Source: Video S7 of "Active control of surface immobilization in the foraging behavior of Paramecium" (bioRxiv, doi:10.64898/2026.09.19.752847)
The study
The authors ask why and how the freshwater ciliate Paramecium tetraurelia sometimes stays immobile on surfaces, using long-term tracking, drugs, mutant strains, high-speed imaging and flow measurements.

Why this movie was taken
An old proposal holds that Paramecium anchors to surfaces with trichocysts, needle-like organelles docked below the membrane and released by exocytosis. The cells here are the trichless mutant, which has no trichocysts, washed into an inorganic calcium-potassium solution (the paper lists 1 mM CaCl2, 4 mM KCl). There is no fluorescent marker. The single panel shows one whole drop at low magnification; the dark ring is taken to be the drop's edge and the small elongated grey objects the cells. In this study, low-magnification drops were filmed at 20 Hz, and averaged background images (10-30 s each), in which moving cells fade out, were also saved. Whether this movie shows raw or averaged frames is not stated. Chamber type, playback speed, duration and scale are not given for this movie.

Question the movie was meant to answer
How do cells without trichocysts behave in the drop over time, in movement and position?

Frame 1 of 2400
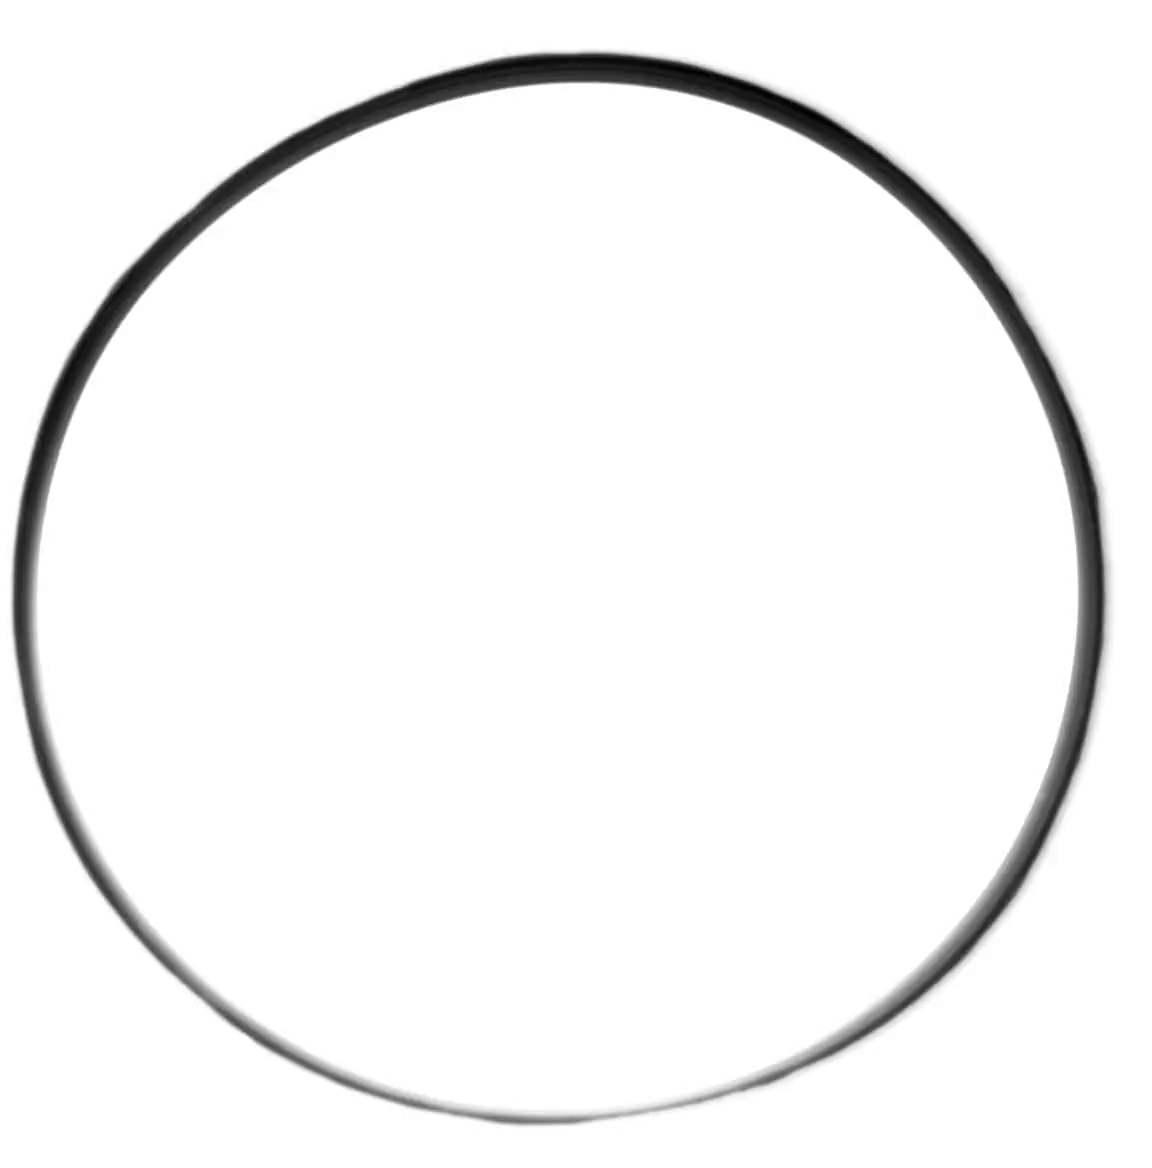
Paramecium tetraurelia is a single swimming cell, roughly 0.1 mm long, covered by thousands of cilia whose coordinated beat drives it forward in a helix. Membrane voltage sets that beat: calcium entering through ciliary channels reverses it, so the cell backs up and turns, while potassium conductances help restore the resting voltage. The calcium-potassium solution therefore sets the cell's electrical state and offers no bacteria to graze. Paramecium can also slow and stop near surfaces; in P. caudatum sliding along glass, the cilia next to the wall stall while the others keep driving flow (PMC6284593). In wild-type cells, docked trichocysts can fire by calcium-triggered exocytosis, and they were once proposed as the anchors. Trichless cells lack them, so any lasting immobility here would have to rely on something else, perhaps cilia, either gripping the surface or beating against it.

At the start, no cell is resting detectably anywhere in the drop: the interior is blank right up to the meniscus. If these are averaged backgrounds, that means the cells are all swimming, since moving cells blur away and only settled ones would persist. If the frames are raw, swimmers should appear, as they do plainly in a companion movie of this study, so their absence favours averaging, though cells hidden in the dark rim or lost to contrast cannot be excluded.

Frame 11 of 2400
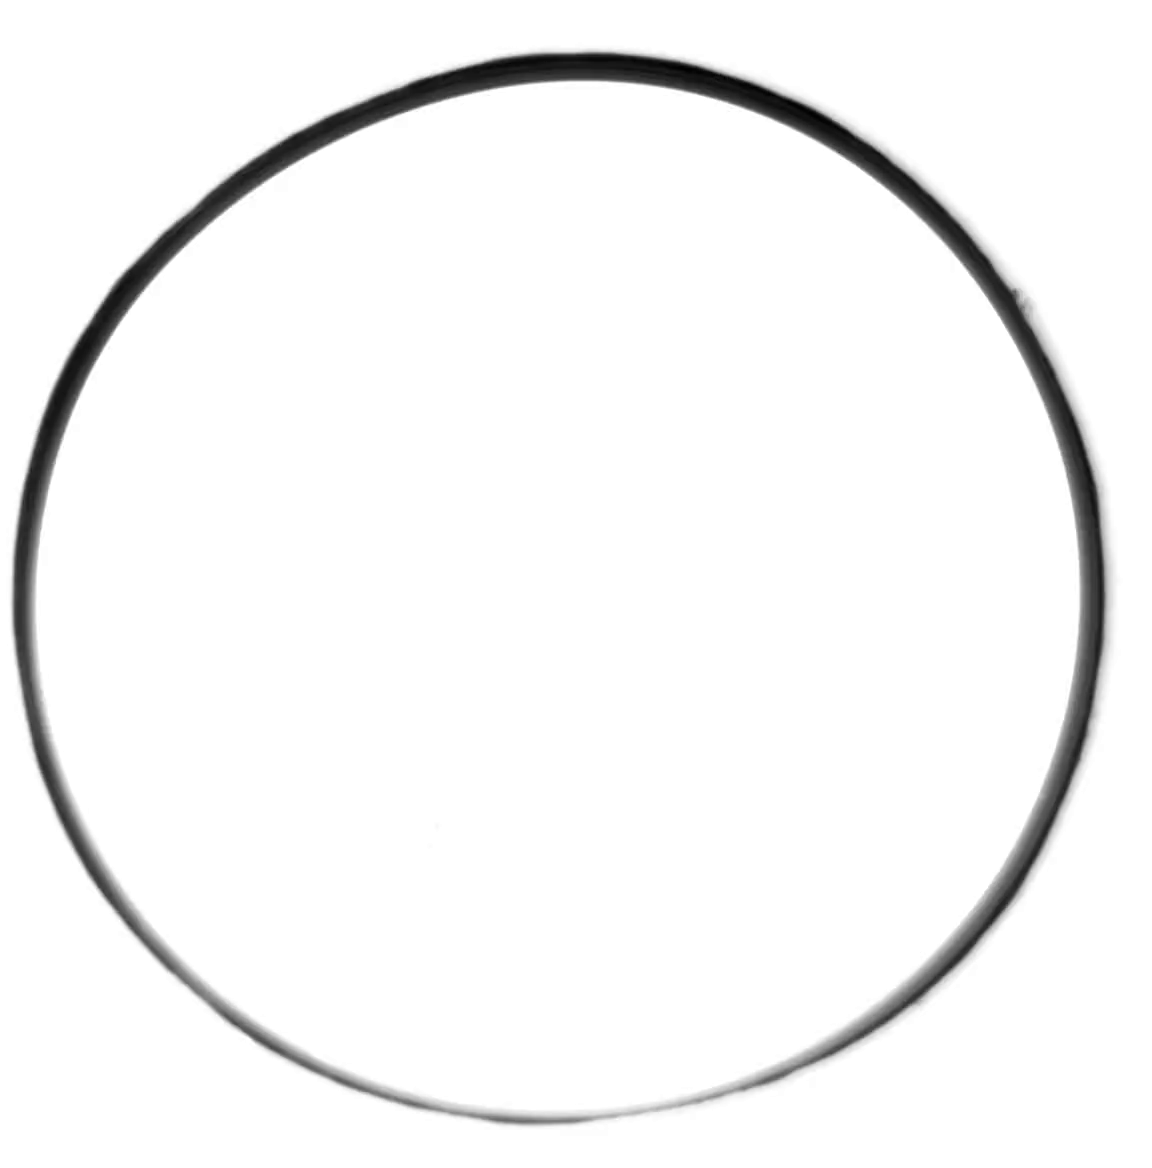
A few trichless cells probably make brief stops, but none yet settles lastingly in the open drop. One small elongated body, with the look of a Paramecium, appears in the lower interior and is gone within a few frames. Fainter specks nearby shift or dissolve, leaving only a trace now. If these are averaged frames, a distinct body is a cell that stayed in place for much of one averaging window, while a faint one paused only briefly. In raw frames they could simply be swimmers crossing the drop, so the stop itself is an inference.

At the drop's edge, small projections appear and one persists at nearly the same place into the current frame. It may be a cell held at the contact line, where the thinning liquid confines it and its cilia meet the surface, but debris or distortion by the curved edge could look similar. If it is a cell, it is staying put without trichocysts, though geometric trapping would not require adhesion.

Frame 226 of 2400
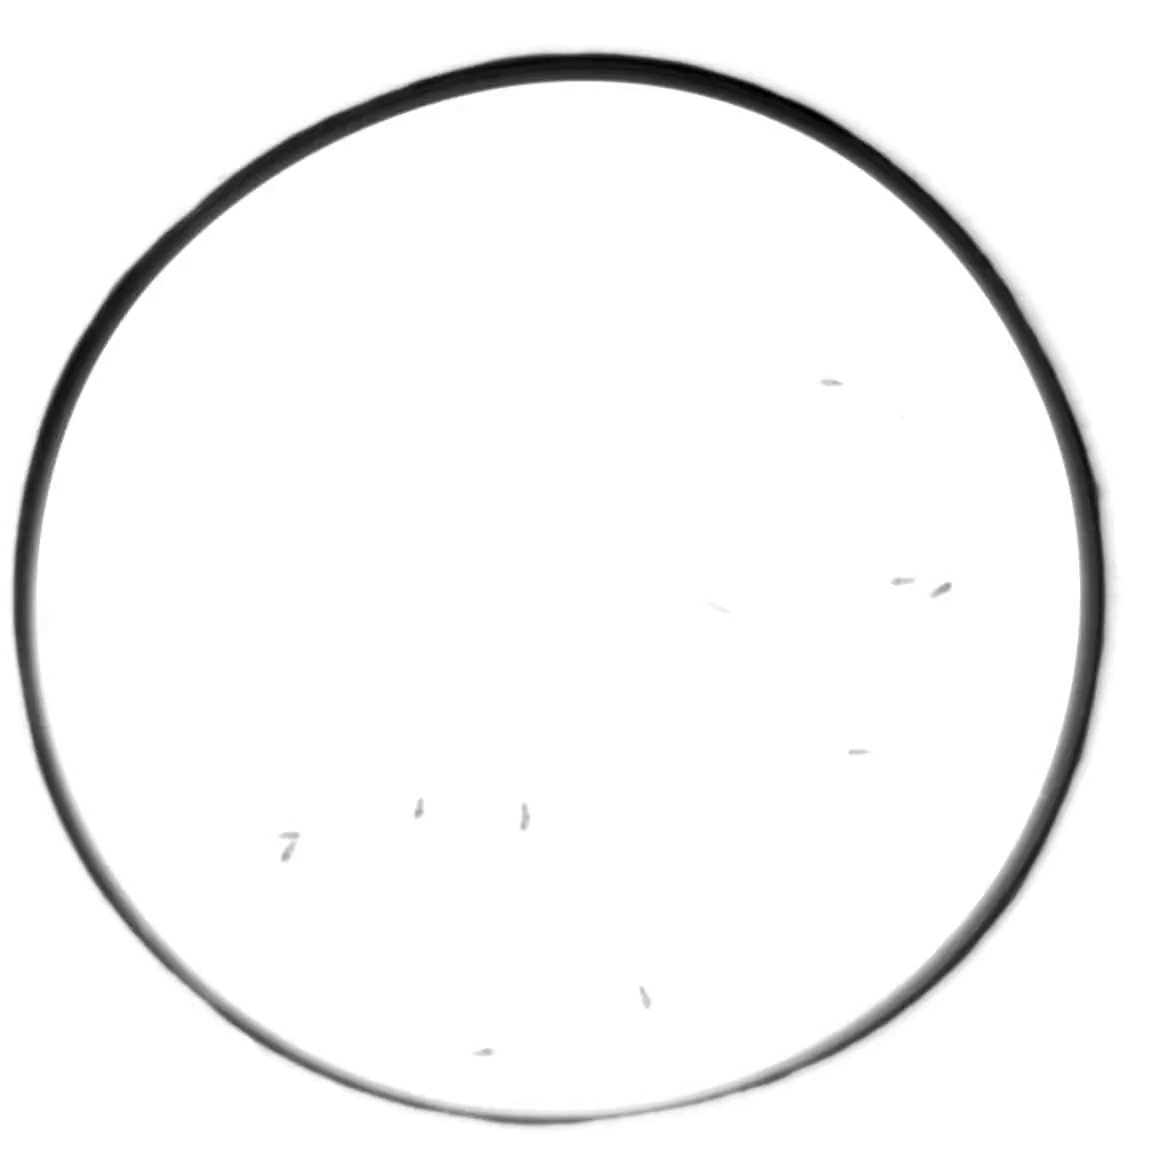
Trichless cells are now stopping in the open drop in growing numbers. The interior goes from almost empty to about ten distinct bodies, mostly in the lower and right parts. If these are averaged frames, more cells are spending long enough in place to register, so trichocysts are not needed for stopping. Most stops are still brief, because many bodies vanish and others appear elsewhere, but a few cells keep nearly the same position and orientation between successive views, including one in the upper right, one near the right meniscus and one low in the drop.

One lower-left spot is occupied almost from the start and stays so. A single body turns there, others join it in a tight cluster, and a pair is left: one cell then keeps its place and nearly its angle to the end, while its partner swings round beside it. So individual cells do pivot here, perhaps drawn by a local surface feature, a particle or each other. The gradual onset may reflect recovery from washing, but nothing here reports the cause or what holds the cells. The earlier rim projection did not persist, which weakens its reading as a trapped cell.

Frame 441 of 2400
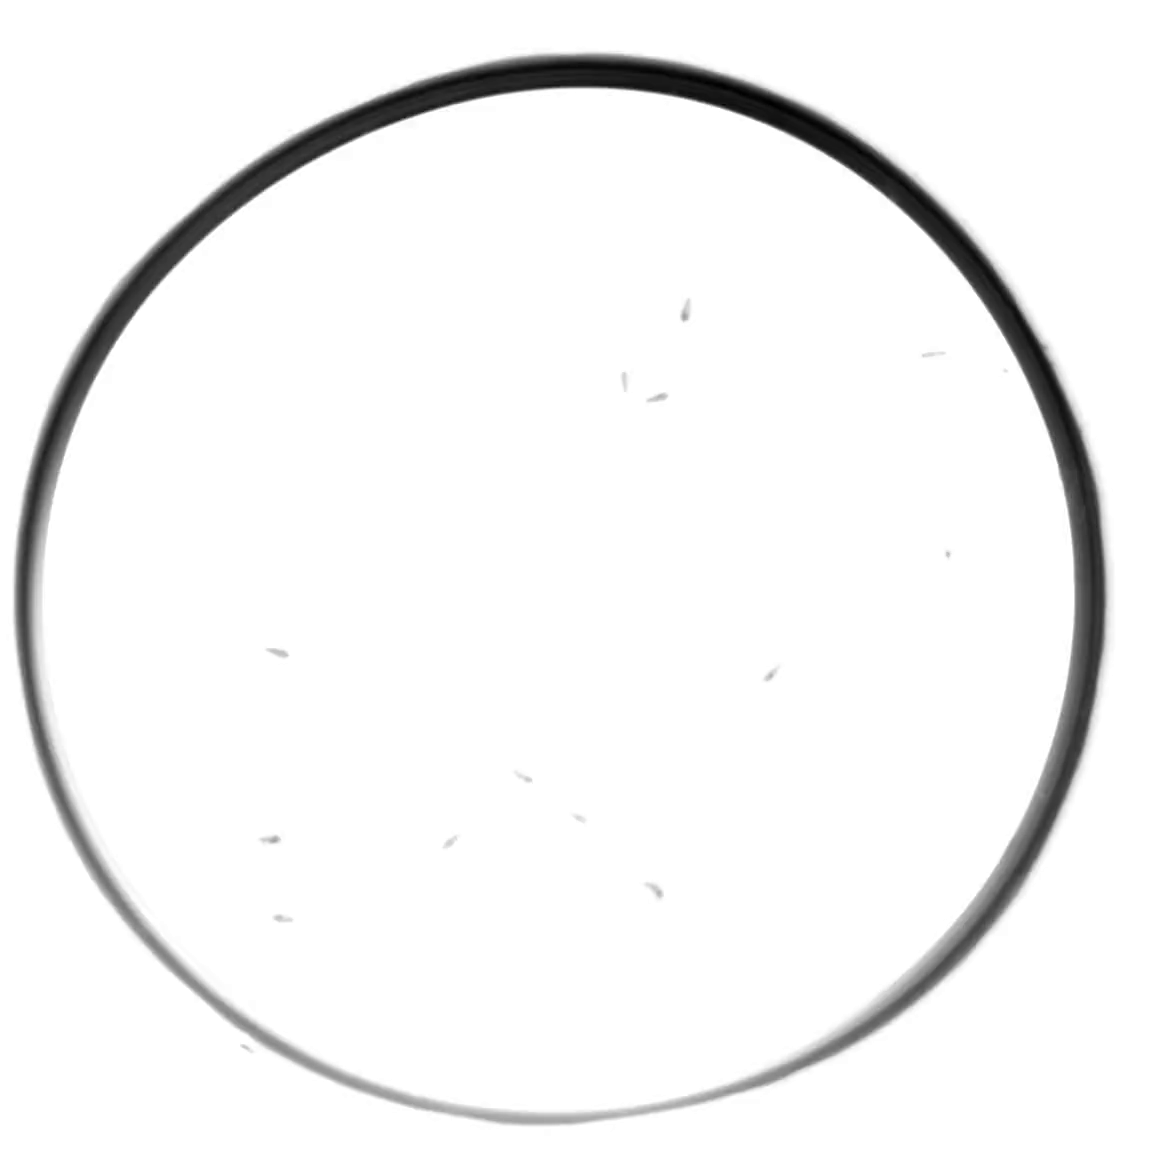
The trichless cells have not yet reached a stable balance: resting cells rise from about ten to about fourteen, fall to seven or eight as departures win, then recover to about twelve. Dwell times vary widely. One cell in the upper right keeps its place and nearly its angle for almost the whole interval, then disappears by the end; another near the centre lasts a shorter time, and the pair near the right meniscus leaves early. Prolonged but reversible immobility without trichocysts argues against a one-way anchor; the movie does not show whether ciliary contact or ciliary beating holds the cell.

At the lower-left spot the pair breaks up one cell at a time. One member swings through a wide arc and then leaves, while the other stays nearly still for most of the interval before it too shifts and turns. That is pivoting by a lasting cell, not constant replacement. Stops now also appear in the upper right, though most resting cells still lie in the lower half. The meniscus band widens slightly inward, perhaps through slow evaporation, with no gathering of cells there.

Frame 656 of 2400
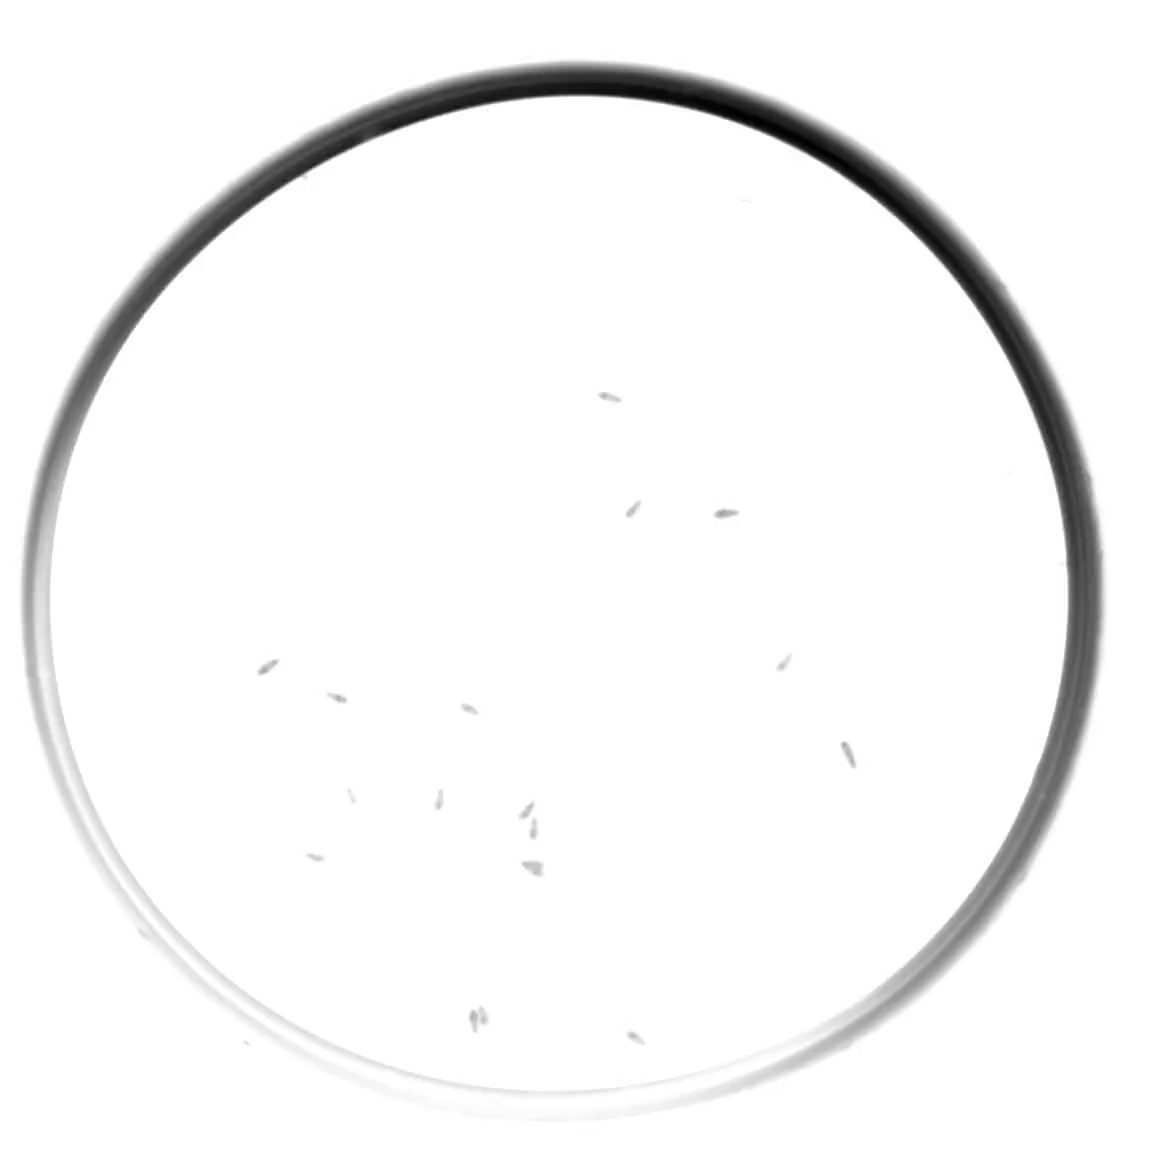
More trichless cells are now at rest, and some hold their places longer than before. The drop rises from about a dozen bodies to a peak near twenty, then eases to about sixteen. The cell to the right of centre stays within about a body length throughout while its angle changes, which suggests a local hold around which it can pivot. Another on the left arrives early and keeps its place and nearly its orientation to the end, while many neighbours come and go. These long stays occur without trichocysts; whether they depend on ciliary adhesion or on the thrust of beating cilia cannot be told, because the cilia are not resolved.

Just below the centre-left, cells gather into a loose group that then thins to a few, and a tight pair persists near the lower meniscus. Respired carbon dioxide acidifies the medium and attracts Paramecium in other work (PMC9946239), so it could contribute, but chance encounters or one cell recorded at successive positions within an averaging window could also explain the grouping. Along the lower left the liquid's edge draws inward from its old line, probably by evaporation, yet most settled cells remain away from it, arguing against edge trapping.

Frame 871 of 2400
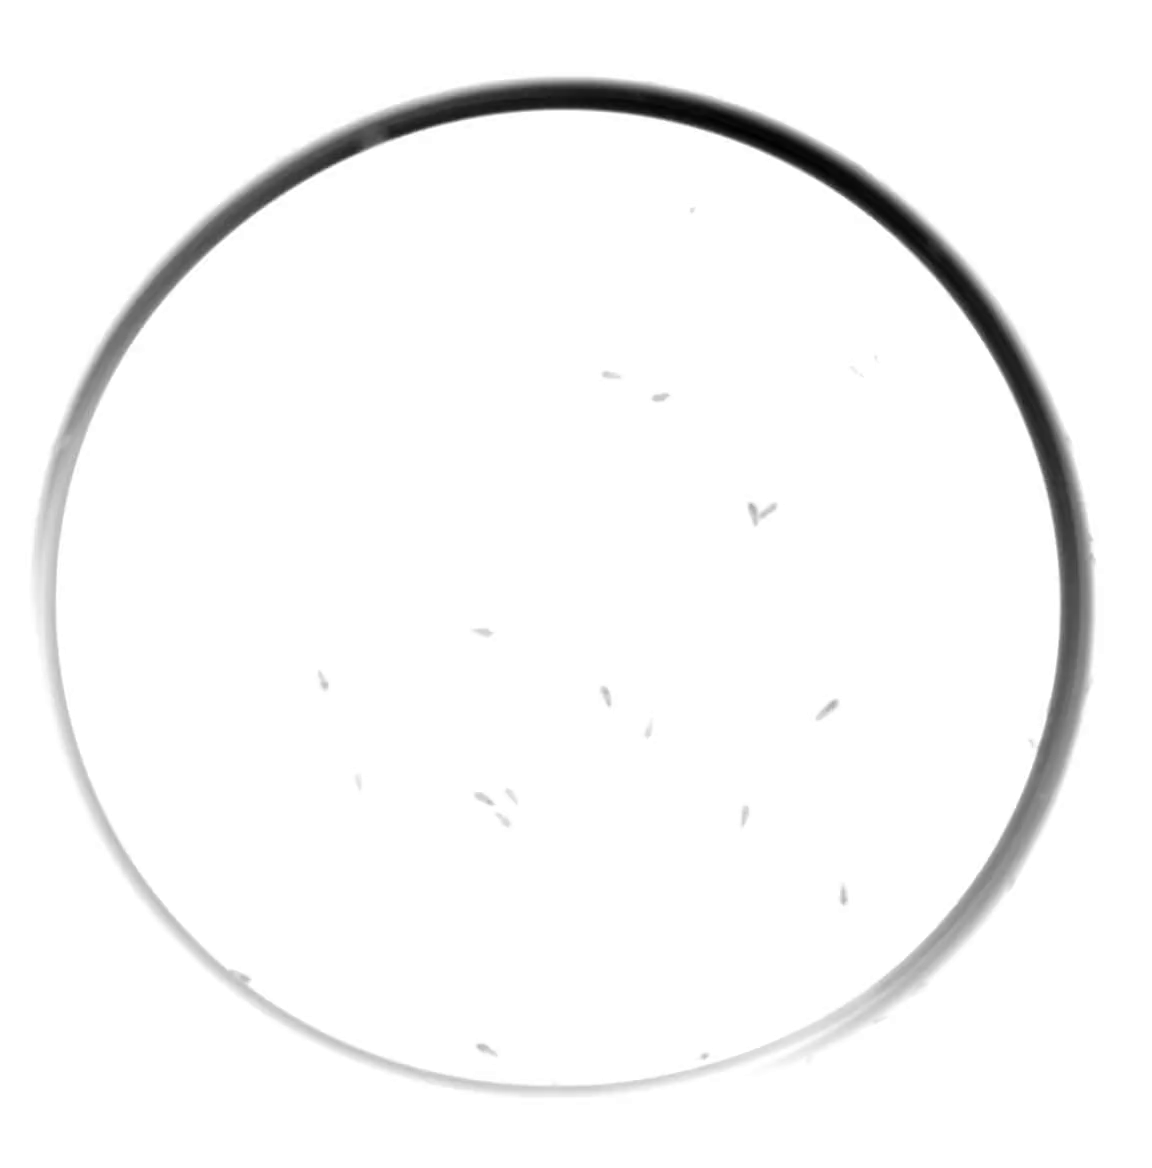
Trichless cells keep their places about as long as before, while their number dips to the low or mid teens and then recovers to about twenty. Several persist from one view to the next: one in the upper right, one left of centre, one near the centre and one by the lower meniscus. The upper-right cell swings from flat towards upright while moving about a body length or less, which strengthens the case for a local hold that permits pivoting. Its neighbour shifts abruptly from one side to the other, then turns gradually and ends touching it in a V. Both were separate bodies earlier, so here the pair is unlikely to be one cell averaged twice.

The hold remains reversible: a third member of that group stays for several views and then leaves, and the leftmost resting cell also goes. Beating cilia or small flows could turn the body, but what holds it is not visible. The drop shrinks slightly, consistent with evaporation slowly concentrating the ions, and most resting cells remain away from its edge.

